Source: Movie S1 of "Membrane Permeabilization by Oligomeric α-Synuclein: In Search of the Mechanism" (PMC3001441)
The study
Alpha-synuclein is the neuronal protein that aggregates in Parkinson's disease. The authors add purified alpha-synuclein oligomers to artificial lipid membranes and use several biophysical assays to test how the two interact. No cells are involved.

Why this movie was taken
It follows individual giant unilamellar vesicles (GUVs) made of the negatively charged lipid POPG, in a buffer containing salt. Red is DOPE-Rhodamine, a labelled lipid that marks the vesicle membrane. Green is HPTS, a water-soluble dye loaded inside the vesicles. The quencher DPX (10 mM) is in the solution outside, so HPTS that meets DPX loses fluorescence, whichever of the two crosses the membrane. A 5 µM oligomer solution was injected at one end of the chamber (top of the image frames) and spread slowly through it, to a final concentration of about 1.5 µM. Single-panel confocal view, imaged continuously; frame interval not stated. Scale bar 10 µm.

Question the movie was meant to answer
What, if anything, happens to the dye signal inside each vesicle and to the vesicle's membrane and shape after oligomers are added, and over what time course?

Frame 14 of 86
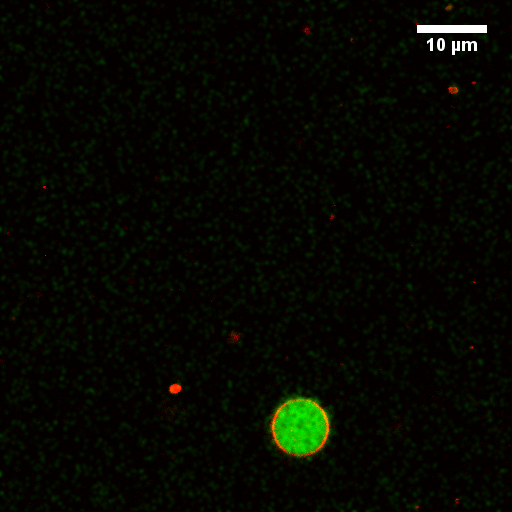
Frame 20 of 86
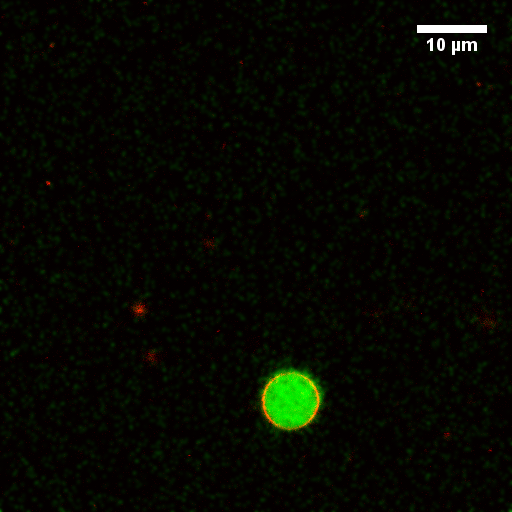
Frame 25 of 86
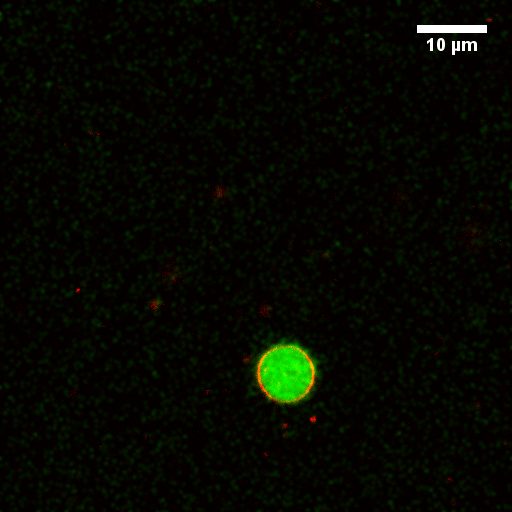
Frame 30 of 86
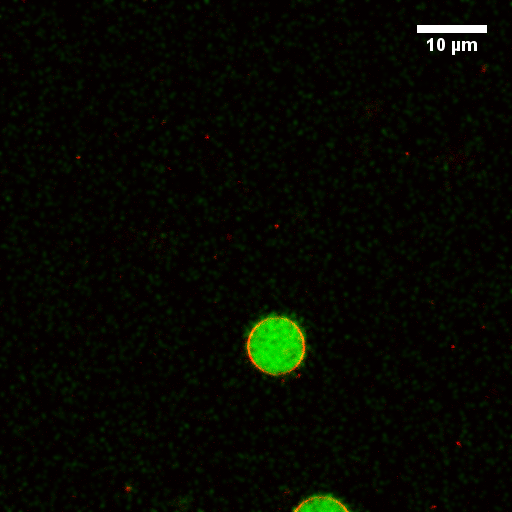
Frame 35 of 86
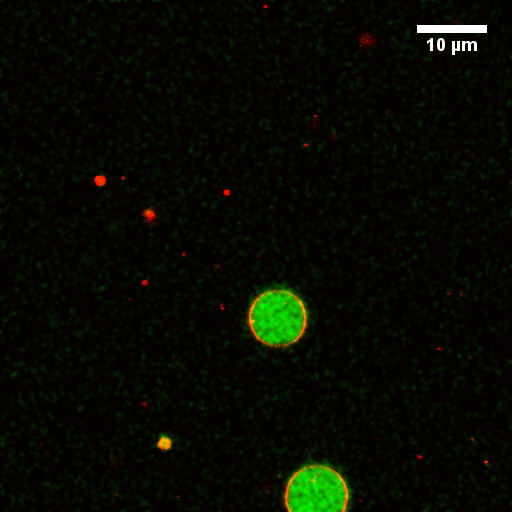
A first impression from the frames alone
Rhodamine-rich particles inside the vesicles seem to disappear after the collapse. Seen: before failure both lumens repeatedly contain moving rhodamine specks (first vesicle in frames 8, 10, 18, 25, 32, 37, 42; second in most sampled frames from 37 to 64 and two specks in 69). After failure the first still shows a speck in frame 44, but sampled later frames show essentially none. The second lumen looks empty at 71, 73 and 78-86, apart from a possible speck at the rim in 76. Rhodamine particles lie outside the second vesicle at 71-73, but their origin cannot be traced. Inference: lipid fragments far larger than HPTS may have left through a brief micron-scale opening that resealed, or may have joined the membrane or settled out of focus once the internal solution exchanged. Expulsion would mean the final event is much larger than an oligomer-sized pore.

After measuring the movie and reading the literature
Membrane specks vanish when giant vesicles suddenly leak
In both of the two artificial vesicles seen to lose their dye, fluorescent lipid specks drifting inside disappeared from the imaged plane within about a second; a brief hole about a micrometre wide might explain it, but no speck was seen leaving.

The observation holds in 2 of 2 vesicles seen losing dye; the exit of specks through a hole is untested. A crossing, a gap in the ring or trapped beads would be needed, and this movie offers none.

POPG vesicles carry rhodamine-bright lipid specks that tumble through the lumen. In red alone, vesicle A shows specks in 30 of 42 frames before dye loss and 2 of 35 after; B in 35 of 37 and 2 of 17. A keeps one in frame 44; B shows two in frame 69 and none in 70. Specks outside stay as frequent and ring brightness is steady, so focus and detection did not fail. B had thinned slightly by frames 66 and 68. A third vesicle, dark from the start, still holds 3-4 specks: being dye-free does not require being speck-free, though it may never have been loaded.

The cause is inferred. In frame 69 B's green falls line by line, about nine standard deviations beyond earlier frames, with no left-right slope, as if the scan caught the vesicle emptying. At the 0.67 s interval implied by Figure 2, decay takes about 35 ms, which a published effusion formula turns into a hole about 0.7-1.6 µm in radius, depending on assumptions. This comes from one vesicle. A slower tail of dye suggests the hole soon narrowed; closure was not tested.

Several measurements speak against simple expulsion. A does not shrink and B shrinks about 3% in radius, too little to flush the lumen. Outside specks near the vesicles do not exceed baseline. A rim blob and a speck outside it in A frames 43-44 look like an exit, but specks sit in that sector in 13% of earlier frames. The main rival is sticking to, or fusing with, the membrane once salt enters. Rim specks do appear briefly, yet protruding ones are rarer after collapse than before, although pasted test specks are recovered 86-98% of the time. Flat fusion or attachment at the unseen pole stays possible. I put exit at 45% and sticking at 35%.

The paper does not mention specks, though Figure 2 shows a few. It already argues for large transient defects from 70 kDa dextran escape. Nearest published case is PG vesicles losing internal structures through a detergent macropore; osmotic and laser examples also exist. What is left is a small new case in two vesicles, without an oligomer-free control.

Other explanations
1. Specks stuck to or fused with the inner membrane (about 35%). For: rim specks in A frames 43-44 and B frames 76 and 78; salt and divalent quencher entering a sucrose lumen would screen repulsion between anionic lipids (inference); no exit was seen. Against: rim excess in 6% (A) and 12% (B) of frames after collapse, 62% and 39% before, although pasted specks 3-5 px inside the ring were recovered in 86-98% of trials. Not excluded: recovery is only 41-61% at 1 px, flat fusion is too faint to see, and the lower pole is out of view.
2. Settling free to the floor (about 5%). Against: Stokes estimate about 0.02 µm/s for 0.5 µm radius; they vanish in about 1 s.
3. Focus, bleaching, quenching or display artefact (about 3%). Against: steady ring and outside specks.
4. Clearing unrelated to, or starting before, the collapse (about 12%). For: B thins at frames 66 and 68. Against: A does not thin, and two specks are in B at frame 69.
Transport idea for either leading account: the salt gradient pulls specks towards the opening (diffusiophoresis). No direct evidence here.

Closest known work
Nearest: PMC8188222 (opened). PC/PG giant vesicles treated with detergent and calcium open one macropore 'through which internal structures can leave the vesicle'. Same: PG membrane, internal lipid structures, macropore. Differs: detergent, pore stays open tens of seconds until the vesicle dissolves, exit seen.
PMC4197780 (opened): a daughter vesicle is expelled through a short-lived pore that reseals; osmotic trigger.
PMC13062984 (opened): beads leave a laser-heated vesicle through a fissure open about 67 ms, which reseals with shrinkage.
PMC3001441 (source): molecular version, 70 kDa dextran in LUVs.
PMC3705284, PMC11481189 (passages opened): nothing closer in those passages.
Left as new: speck clearing timed to dye loss in two POPG vesicles after alpha-synuclein oligomers, with intact outline.

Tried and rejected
Green bleed-through making specks: rejected. Focus or brightness loss: rejected.
Tests that went against expulsion: outside shell specks rise from 0.1 to 0.5 (A) and 0.2 to 0.5 (B) per frame over ten frames, but overall pre-collapse means are 0.67 and 0.58; the apparent exit in A frames 43-44 is not rarer than chance allows; radius too constant for flushing; no gap in the ring; particles near B in frames 71-73 lie upper left, whereas the last luminal specks were at right, so origin untraced.
Test against lasting protruding wall attachment: rim excess rarer after collapse.
Dye also fades slowly before each collapse (A 230 to 144, B 220 to 130); leak and bleaching were not separated. First strip script failed, rerun as a check.

